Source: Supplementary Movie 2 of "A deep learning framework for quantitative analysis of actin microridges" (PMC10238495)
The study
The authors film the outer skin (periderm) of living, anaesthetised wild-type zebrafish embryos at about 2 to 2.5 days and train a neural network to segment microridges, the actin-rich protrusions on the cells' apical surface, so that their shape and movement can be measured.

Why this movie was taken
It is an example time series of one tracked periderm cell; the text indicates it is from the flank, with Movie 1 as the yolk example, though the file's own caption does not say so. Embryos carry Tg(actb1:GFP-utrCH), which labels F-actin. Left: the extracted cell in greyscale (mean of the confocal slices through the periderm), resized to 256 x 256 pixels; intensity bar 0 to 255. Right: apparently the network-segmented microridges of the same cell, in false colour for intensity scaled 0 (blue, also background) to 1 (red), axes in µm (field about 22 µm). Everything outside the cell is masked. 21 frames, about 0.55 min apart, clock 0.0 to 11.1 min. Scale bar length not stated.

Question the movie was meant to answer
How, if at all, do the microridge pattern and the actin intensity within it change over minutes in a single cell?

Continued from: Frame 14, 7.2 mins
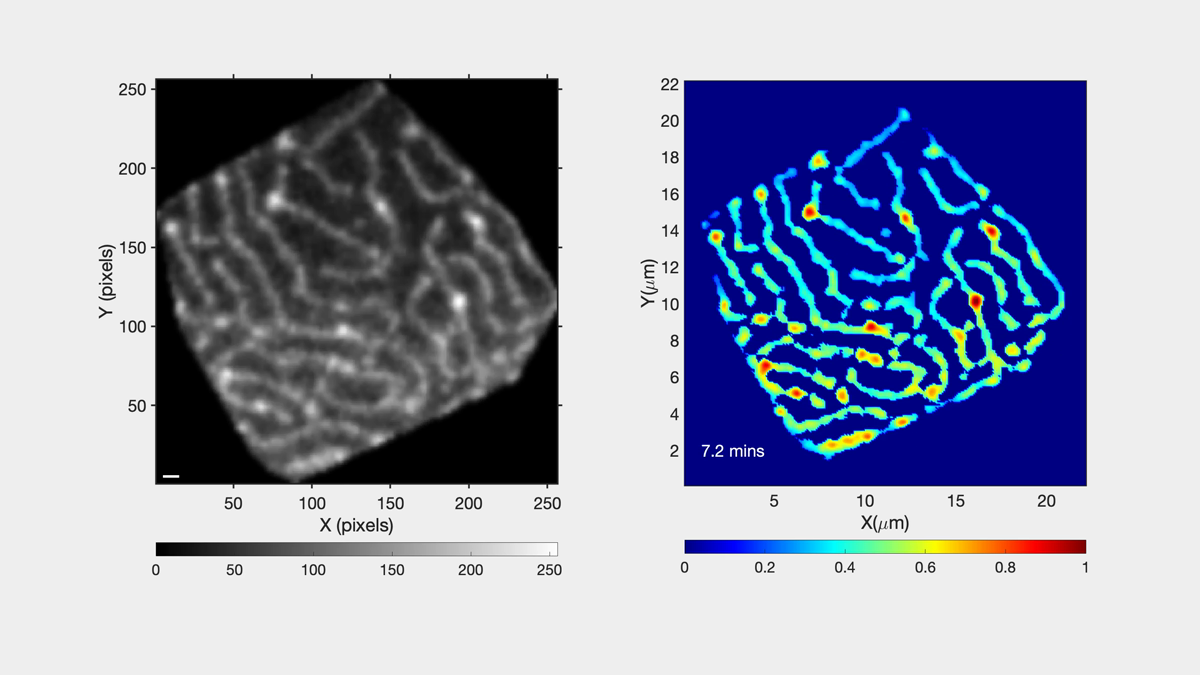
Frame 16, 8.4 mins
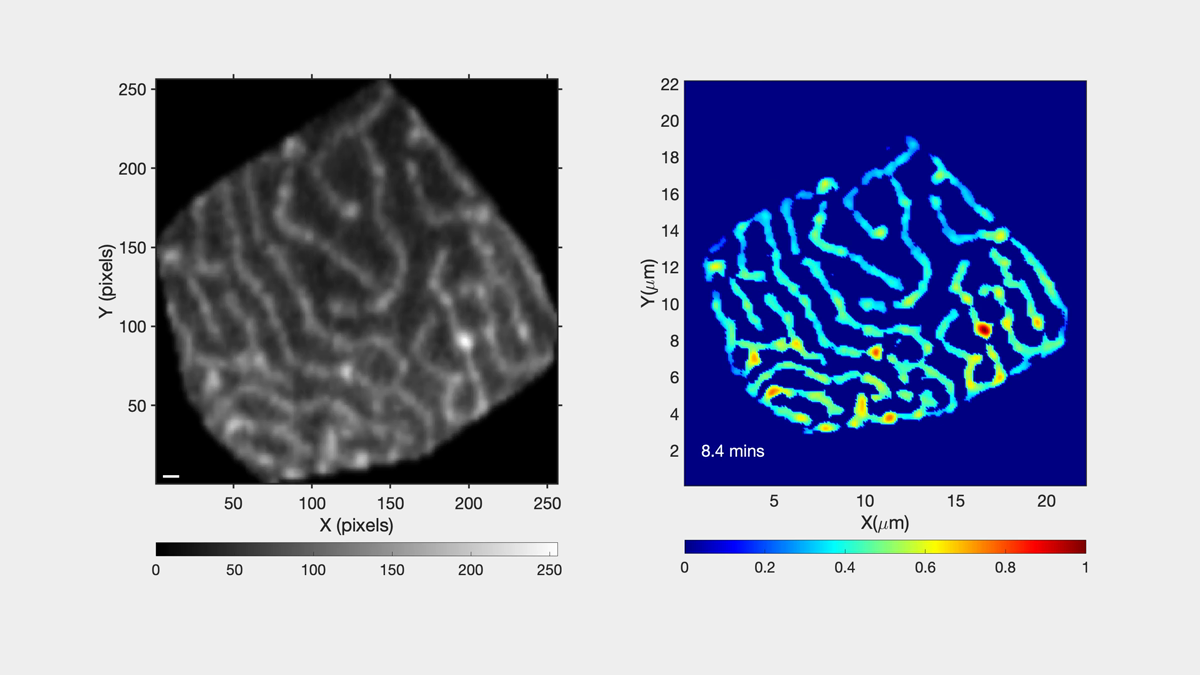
The cell remodels individual ridges within a lasting scaffold, and its foci again prove short-lived. In the sparse region, the strong actin focus on the hook's descending limb is gone by 7.8 min, leaving an evenly labelled ridge, and the elbow below softens somewhat over the same minute. Local actin loss could let the ridge relax, but the focus lay about 2 µm above the elbow, so one need not cause the other. The hook's arc runs on as one ridge at first, then ends early, leaving a faint fragment beyond a gap. The inner ridge still touches the hook at 7.8 min, then stops just short of it, so that contact is reversible. The loop's free arm gains a bright tip.

Near the far border, the intense focus is lost amid blurred, denser signal, then reappears at the same place on a similarly shaped strand. A preferred site for actin gathering is possible, but a focus change could have hidden it.

The closed oval near the lower border is no longer recognisable, although the redrawn outline cuts off part of that area, while a small ring becomes clear near the cell's centre. The parallel array persists with fewer foci.

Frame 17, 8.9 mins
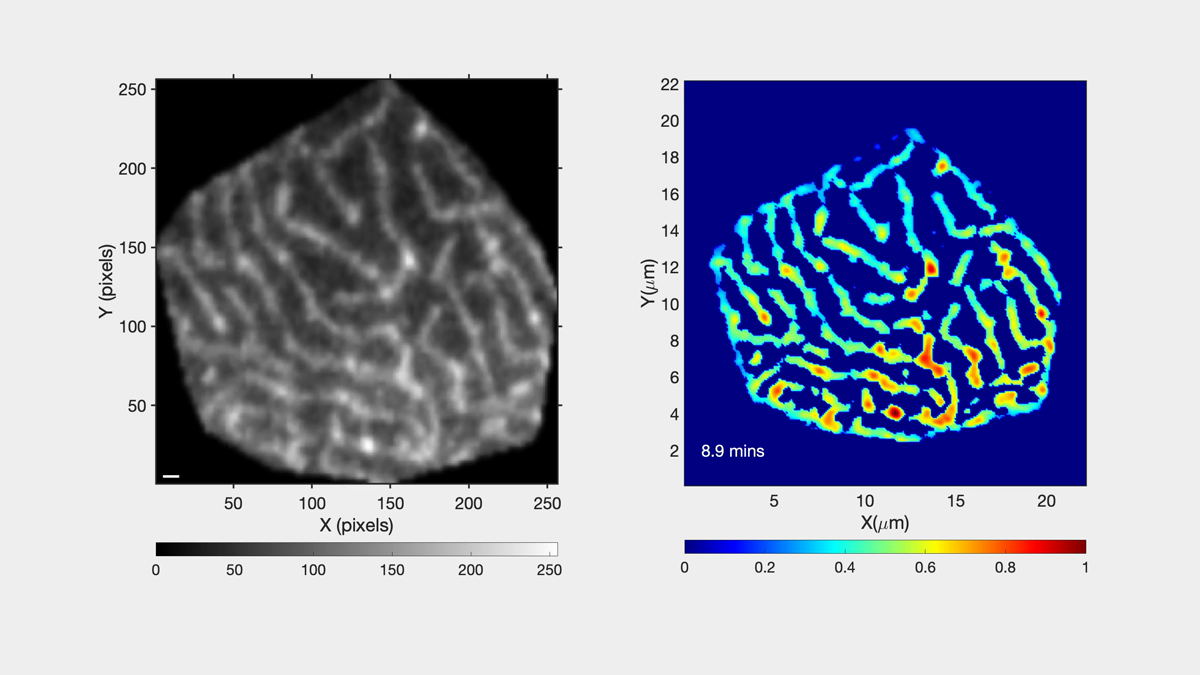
The cell gathers actin at the hook's elbow within half a minute. Signal there rises from about 1.1 to 2.0 times the ridge's typical level, with a second, weaker focus at the turn into the arc. The ridge was already bent at this point, and the bend sharpens only by some ten degrees, so the main event is accumulation of F-actin on an existing curve. Assembly or clustering could do this, with contraction perhaps adding a slight bend; neither is reported here. This site lies below the limb focus of 7.2 min, so it is a new site rather than the same one relighting. The faint fragment now nearly rejoins the arc, while the inner ridge still stops just short of the hook and its upper rod looks separate from it.

Near the far border, the intense focus disperses but its strand remains, running straighter below a weak upper link. This counts against a steady actin-gathering site there. The small central ring opens as actin concentrates on one side.

The frame is blurrier and its background and ridges look brighter in proportion, as expected when a frame is scaled to its own brightest point, so general enrichment is not shown. The redrawn lower border limits comparison there. The parallel array persists.

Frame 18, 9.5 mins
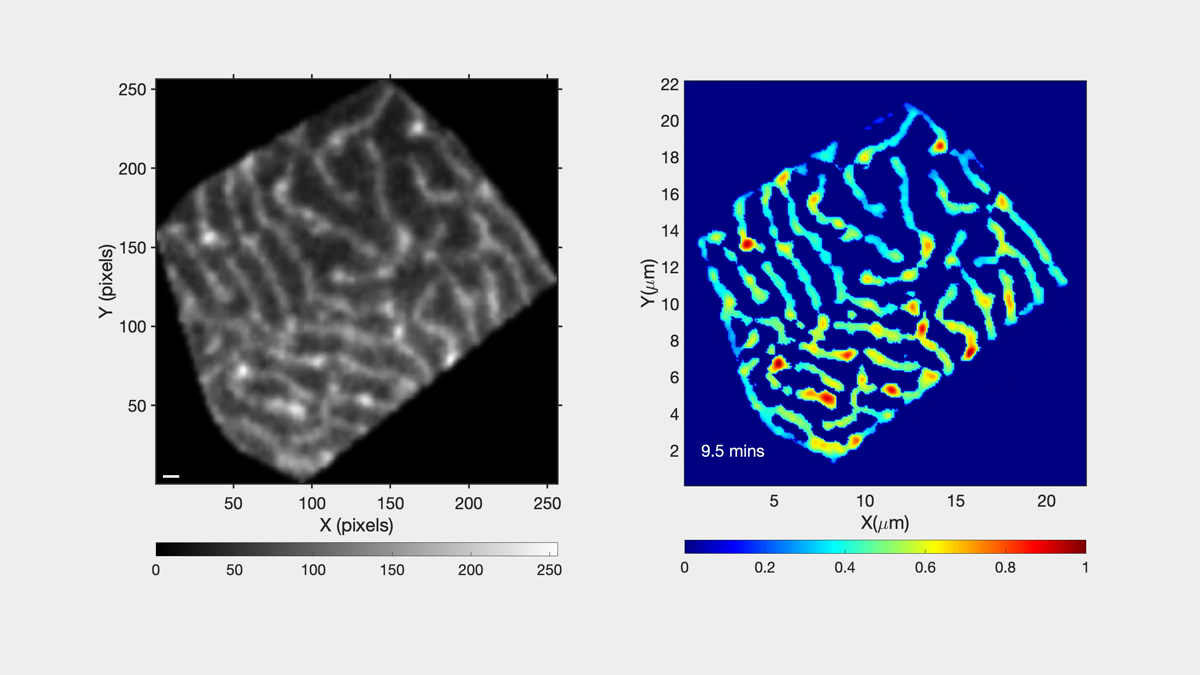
The cell keeps its elbow focus for a second frame and shifts connections among nearby ridges. The hook's bend is essentially unchanged, and the actin on it spreads into a longer patch that is still about 1.7 times the ridge's typical signal, so this accumulation outlasts half a minute and is not tied to a change of shape. The arc regains its lost fragment and runs to a bright tip, so that gap was reversible or only faint. The short rod beside the inner ridge now curves into it as one strand, probably by actin bridging their ends, while the inner ridge's other end still stops short of the hook. The loop's free arm loses its bright tip and curls.

Near the far border, the angular ridge no longer clearly reaches its neighbour, and two foci give way to a small Y-shaped branch. Within the persistent parallel array, one focus brightens strongly.

The lower half loses its haze and shows clearer ridges, so much of the earlier rise was probably focus and scaling, not enrichment. The redrawn border excludes some ridges and exposes others there.

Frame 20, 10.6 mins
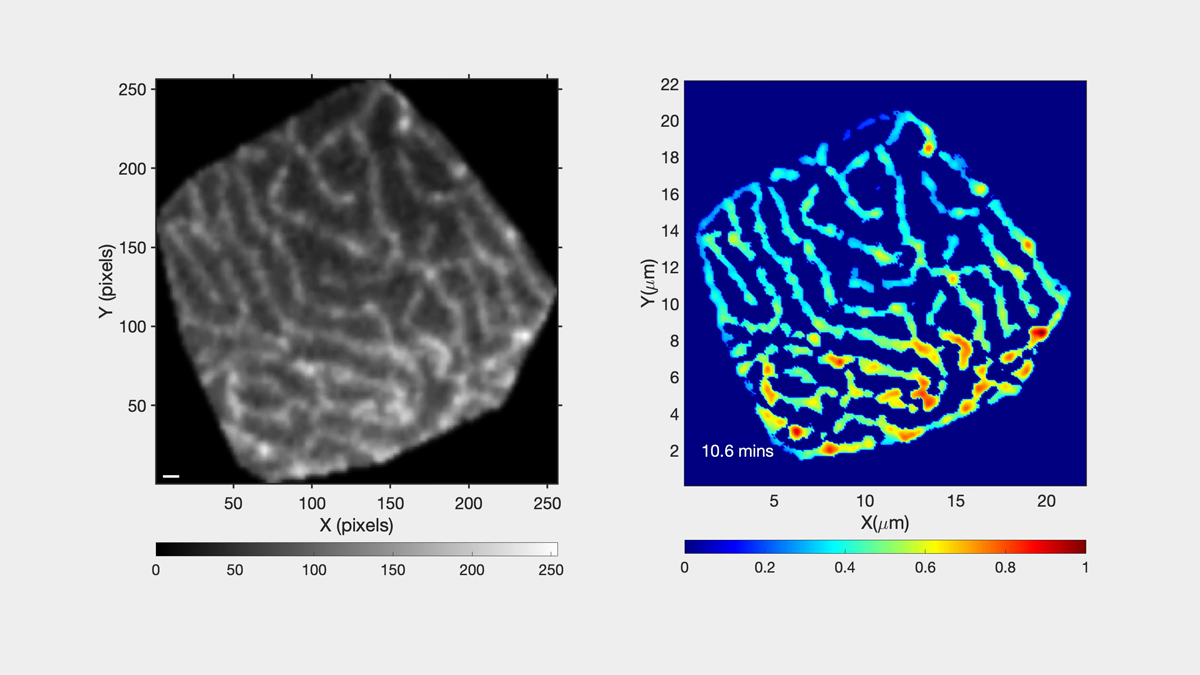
The cell again breaks some ridge connections and makes others while its main scaffold holds. The hook straightens along its descending limb but loses its smooth arc: it first stays a faint, rounded ridge, then ends at a small bend, with the arc reduced to dim fragments. One fragment now seems to reach across to a ridge on the far-border side, with a modest actin focus at the junction. Local actin loss on one side and bridging on the other would explain this partner exchange. The inner ridge and its rod are again only weakly linked, so their recent joining was not stable.

In the parallel array, the bright focus disperses and ridges run more continuously into the lower region, probably through linked fragments. Near the far border, an intense focus gives way to a short, bright curved ridge, suggesting its actin spread or reorganised.

The apparent dip and rise in signal affect background and ridges alike, as expected when each frame is scaled to its own brightest focus, so they report neither loss nor assembly of actin across the cell.

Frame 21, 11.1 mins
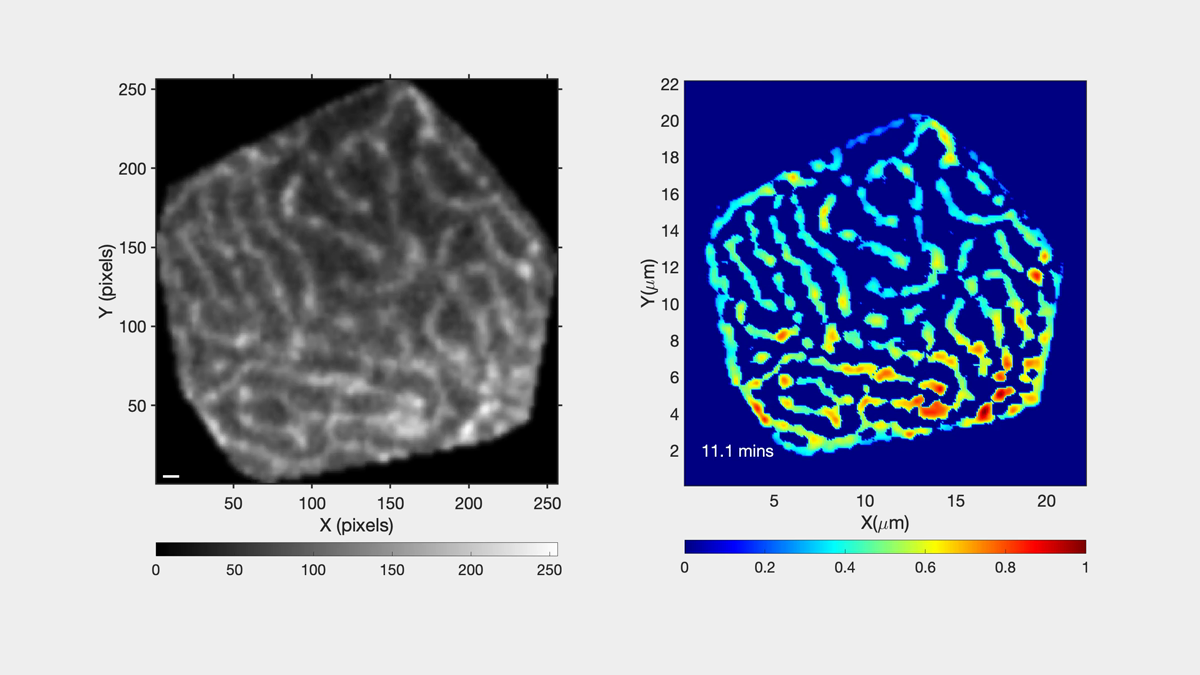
The cell is still exchanging ridge connections on a lasting scaffold. The hook's arc returns as a curved strand below a bright bend, so last interval's partner exchange did not hold, and the bridge toward the far-border side is no longer clear. The descending limb above instead thins into beads, while its upper end curves into the open loop as a rounded arch. Actin may be lost from one stretch while bridging others, with cortical tension reshaping them, although thin links could fall below detection. The rod brightens but separates from the inner ridge.

Near the far border, a short ridge lengthens into a continuous strand, and the bright curved ridge below it is no longer distinct. The parallel array persists, but its lower extensions break into beads within a hazier band, so focus may exaggerate the severing. Bright actin patches remain near the lower border, where the redrawn outline limits interpretation.

This last-shown pattern matches the 0.0 min frame as closely as it matches its neighbour at 10.6 min (both 0.71 after alignment), down to the broken hook and bright rod. Microridges elsewhere in this movie lose such likeness within minutes, so the two frames are probably adjacent in real time rather than 11 minutes apart: the cell did not return to its starting pattern. No cell-wide trend in actin can be read, since each frame has its own brightness scale.

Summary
A periderm cell's apical microridges are membrane folds filled with F-actin. From other work, branched actin nucleation sustains them and keratin reinforces them (PMC7535935); whether myosin II maintains them is disputed (PMC4895443, PMC4309568). The frames are almost certainly shown out of time order. Matching ridge patterns places them as 5.6, 7.2 to 11.1, 0.0 to 5.0, 6.1 and 6.7 min on the displayed clock, which is the order expected if numbered files were sorted as text. Similarity fixes the sequence; the direction rests on that file-order explanation. Read this way, the cell changes smoothly, without sudden rewiring. It starts (5.6 min) with an inner ridge meeting a hooked ridge and a loop's arm touching it; the arm is free by 7.2 and the inner ridge stops short by 8.4. The hook gathers actin at its elbow (8.9–9.5), then thins and breaks (10.6, 11.1, 0.0). It rejoins at a focus (1.1), smooths (2.2–2.8), and takes in the inner ridge again (3.9), a join that lasts to the end. The parallel array stays recognisable. Actin assembly and loss, perhaps with cortical tension, probably drive this; neither was measured.

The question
The movie answers this partly. The pattern changes over minutes by local joining, breaking and bending within an enduring layout: compare the sparse region at 7.2, 8.9, 10.6, 0.0, 2.8 and 5.0 min, in that order. Likeness between frames declines steadily with true separation, from about 0.72 at half a minute to 0.45 after ten steps. The jumps at 5.6, 6.1 and 7.2 min are not events. Actin within ridges fluctuates faster than layout: about four-fifths of detected foci last one or two frames, although some flicker at the detection threshold, and ridges often outlast them. Whether the cell's total ridge actin changes cannot be answered, because each frame is scaled to its own brightest point. Whether individual joins are true fusions, and whether ridges near the border change, remains unclear, because focus varies and the outline is redrawn and rescaled. One cell cannot show how typical this is.

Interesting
1. Foci come and go without matching changes in ridge shape. At the hook's elbow actin rises from about 1.1 to 2.0 times the ridge's typical signal (8.4 to 8.9 min) and stays high at 9.5, while the bend sharpens only slightly; a similar bend at 2.2–2.8 min has no strong focus, and the 7.2 min focus sits on a nearly straight stretch. Foci may be local bursts of assembly rather than marks of kinking. Confidence is moderate for this one ridge. Faster imaging with myosin and Arp2/3 reporters would test it.

2. The sparse region is not measurably less stable than the parallel array: half-minute likeness is 0.82 and 0.78, falling to 0.54 and 0.51 after eight steps. Close packing may therefore not protect ridges. Confidence is low to moderate, since overall likeness can miss small breaks. Counting breaks per ridge length across cells, with a keratin reporter, would test it; keratin binding stabilises ridges over minutes in other work (PMC7535935).

3. Joins can last. The inner ridge, detached from 8.4 min, rejoins at 3.9 min and holds through 6.7 min, about 2 minutes in true order, while the foci at the join come and go. Actin at a junction may help make a connection that then persists without it. Confidence is moderate, since touching ridges can look fused. Full z-stacks with a membrane marker, from correctly ordered raw frames, would show whether the membranes merge.

